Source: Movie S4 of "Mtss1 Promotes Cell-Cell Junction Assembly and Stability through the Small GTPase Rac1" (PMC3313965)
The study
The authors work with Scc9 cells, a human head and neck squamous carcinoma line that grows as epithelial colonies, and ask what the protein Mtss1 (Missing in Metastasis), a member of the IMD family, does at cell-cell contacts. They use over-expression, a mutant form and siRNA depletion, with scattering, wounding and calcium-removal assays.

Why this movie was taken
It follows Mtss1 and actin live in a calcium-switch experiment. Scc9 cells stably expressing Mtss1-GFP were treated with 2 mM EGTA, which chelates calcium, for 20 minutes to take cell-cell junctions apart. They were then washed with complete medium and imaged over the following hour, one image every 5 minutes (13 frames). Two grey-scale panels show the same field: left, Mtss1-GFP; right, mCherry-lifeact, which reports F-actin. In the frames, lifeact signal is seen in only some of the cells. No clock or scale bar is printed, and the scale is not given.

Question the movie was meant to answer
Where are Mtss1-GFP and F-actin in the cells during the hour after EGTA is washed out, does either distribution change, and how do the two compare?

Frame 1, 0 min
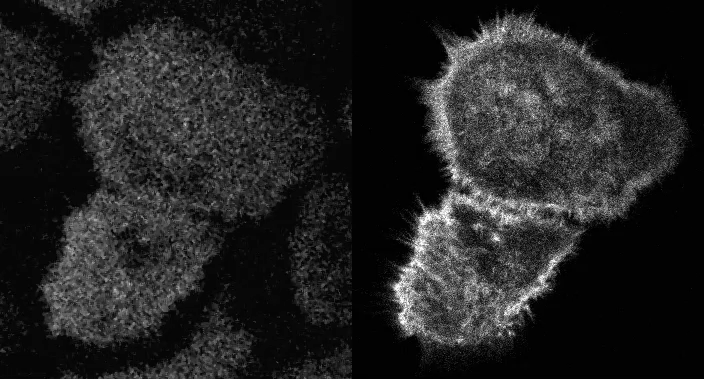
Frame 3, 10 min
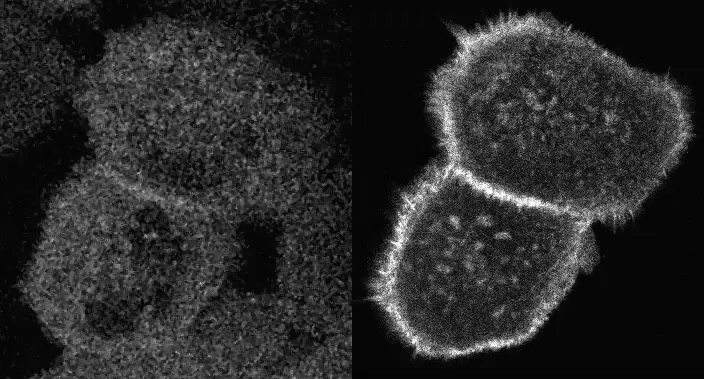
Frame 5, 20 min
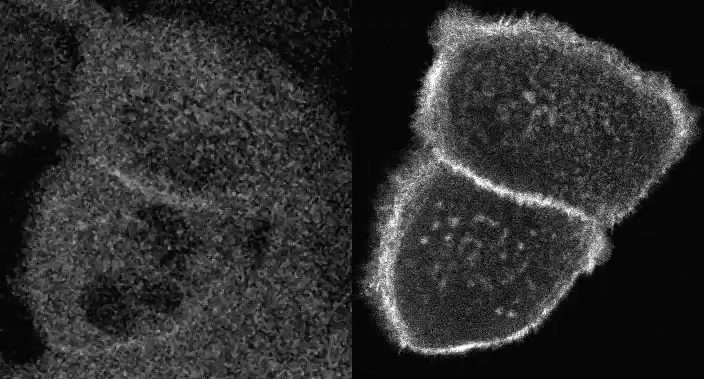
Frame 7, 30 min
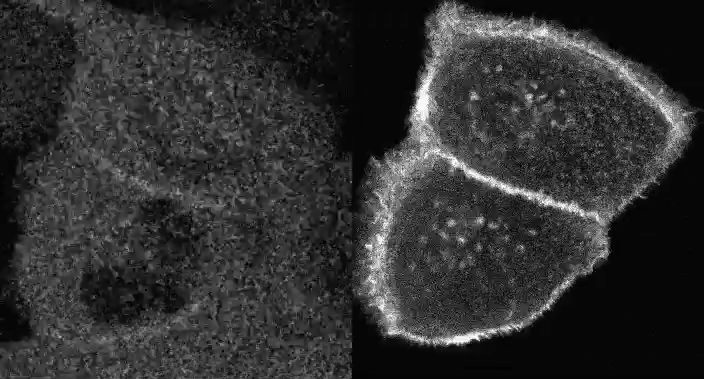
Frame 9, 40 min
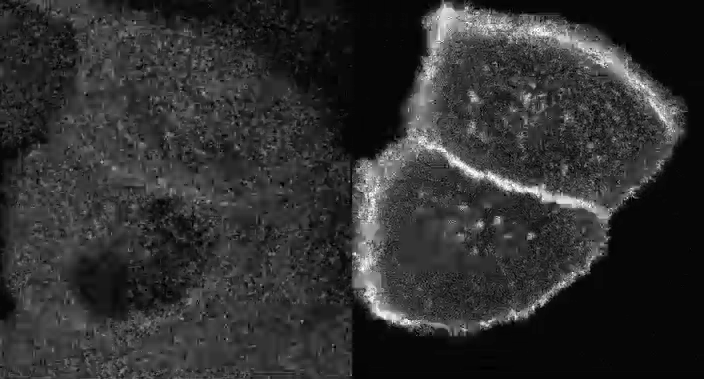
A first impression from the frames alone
The last gap seems to be filled by a small actin-containing lobe, not by a visible actin purse-string. Seen: at 10 min a faint lifeact flap extends from the lower cell's inner corner. A small lobe stays there at 15-25 min, at about the position of the dark gap that shrinks in the Mtss1-GFP panel. The rest of that side becomes smooth and thin, and no bright actin arc thickens around the gap. Known: epithelial gaps can close by lamellipodial crawling or by a contractile cable. Inference: local protrusion, perhaps partly under or over a neighbour, seals the multicellular corner. The notes report closure but not this mechanism. Caveat: only some cells around the gap express lifeact.

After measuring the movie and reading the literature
Actin lobe helps neighbours close one gap
In the one enclosed gap in this movie, a cancer cell pushed an actin-rich lobe into the hole after calcium returned, but the lobe filled only about a quarter of it while unlabelled neighbours covered about two thirds; whether a contracting actin cable also helped was not tested.

Scc9 cells pulled apart by EGTA spread back towards one another when calcium returns. The first reader proposed that the last corner hole is filled by an actin lobe and not by a purse-string. What follows rests on one lobe in one gap. Tests of cause (Rac, Arp2/3 or myosin inhibition, a fully labelled rim, z-sections) cannot be run on this movie.

The lobe is real. It appears between 5 and 10 min, when the corner edge advances 9 px on average and 21 px at most, and it lies inside the hole. The panels register within 1 px at the junction, although an outline fit preferred 6-8 px, so the area shares are approximate. At 20 min about 70% of the GFP-dark patch is already covered by lifeact: the GFP panel alone overstates the hole.

Three measurements narrow the claim. First, the hole shrinks from about 5080 px at 5 min to under 140 at 20 min; the lobe supplies about 27% of this and unlabelled neighbours about 65%. Second, the lobe is not exceptional. Among 28 arcs of the labelled pair's edge it advanced most at 5-10 min but only fourth most by 20 min; outer-left edges away from this gap went further. This looks like general re-spreading. Third, the gap-facing actin is not simply smooth and thin. Its peak rises from 129 at 10 min to 182 at 20 min and falls to 119 by 35 min. That arc shows the strongest transient peak of 28, yet is nineteenth when 20 min is compared with 5 min, so a gap-specific response is not established.

The timing, brightest as the hole disappears, fits actin gathered on contact better than a cable that pulled the hole shut, but that is inference. A partial or unlabelled cable remains possible, and lobe overlap with a neighbour cannot be judged from one plane.

The paper says that EGTA-treated cells retract and re-spread. Its fixed images show corner holes at 0 and 10 min, mostly gone by 60 min, without comment; Fig 2D has no F-actin. The nearest known result is lamellipodial filling of a three-cell endothelial gap (PMC4320108). Epithelial sealing by lamellipodia with discontinuous cables is also known (PMC7810754), as are MTSS1-associated junctional protrusions (PMC10173786).

Verdict: a genuine lobe that takes part in closure, ordinary in kind. 'Not a purse-string' is plausible for the labelled edge and untested for the whole rim.

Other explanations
1. Purse-string or partial cable. For: transient brightening at 15-25 min, 1st of 28 arcs by transient peak; most of the rim is unlabelled, so a cable there would not be seen. Against: the labelled edge is dimmest of 5-25 min at 10 min with 2660 px open, peaks when at most 73-133 px remain, is no brighter at 20 than at 5 min in the arc test (1.01), and bulges into the gap. Pure cable about 5%; some contractile contribution about 30% (can coexist with the best explanation).
2. Neighbours do the essential work and the lobe is incidental. For: neighbours cover about 65% at 5-20 min and about 75% at 10-20 min. Against: lobe covers about 70% of the last GFP-dark patch at 20 min. About 35%; it overlaps with the best explanation, as necessity is untested.
3. Lobe overlapping a neighbour. Lobe GFP rises 22 to 49 by 30 min, above the lower cell's cytoplasm (37) and neighbour (39). Overlap, thickening or Mtss1 arriving all fit. Cannot tell.
4. Registration or codec artefact. For: outline fit prefers 6-8 px. Against: junction fit 0-1 px, and the lobe is visible in lifeact alone over several frames. Under 3% for the lobe itself; the percentage shares are less secure.
5. Focus change as cells flatten. May affect brightness, including the actin peak; about 5% for the lobe shape.

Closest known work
NEAREST: PMC4320108 (opened at passages). After thrombin, a gap at the junction of three endothelial cells was filled by GFP-actin lamellipodia until closed; lamellipodia also overlapped neighbours. Same: multicellular gap, actin lobe. Differs: endothelium, thrombin.
PMC7810754 (opened at passages): MDCK extrusion; basal lamellipodia seal within 30 min alongside discontinuous cables; Rac1 inhibition delays basal closure. Differs: dying cell in the gap.
PMC4510701 (opened at passages): crawling and cable coexist, set by edge curvature; larger engineered gaps.
PMC10173786 (opened at passages): MTSS1 with WAVE-2 and Arp2/3 in lamellipodia-like protrusions at MDCK junctions; cites MTSS1 in sealing endothelial tunnels. Differs: no calcium-switch gap.
PMC5868805 (opened at passages): Rac1 and new contacts in MCF10A; cites Rac1-dependent lamellipodia between facing MDCK cells.
PMC3053312 (opened at passages): model of wound closure by crawling.
PMC12527913, PMC6119192: abstracts only, not opened.
LEFT AS NEW: only the setting, one corner gap between Mtss1-GFP Scc9 cells after EGTA washout, with the lobe's share measured.

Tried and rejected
Panel offset as cause of the lobe: rejected by the junction fit, though the outline fit disagreed by 6-8 px.
Threshold dependence of the lifeact-positive share: 34-37% and 22-26% over nine pairs; the lobe-only share was not swept.
Lobe advance as unique to the gap: rejected, 1st of 28 arcs at 5-10 min but 4th at 5-20 min.
Actin brightening as clearly gap-specific: not upheld, 1st, 4th and 19th of 28 by three measures.
'No thickening': not upheld either, transient peak is real in the row measure, which also detects the bright junction.
Automatic GFP edge finder failed on several rows, so not used.
Repeat in S1-S3: no actin channel.

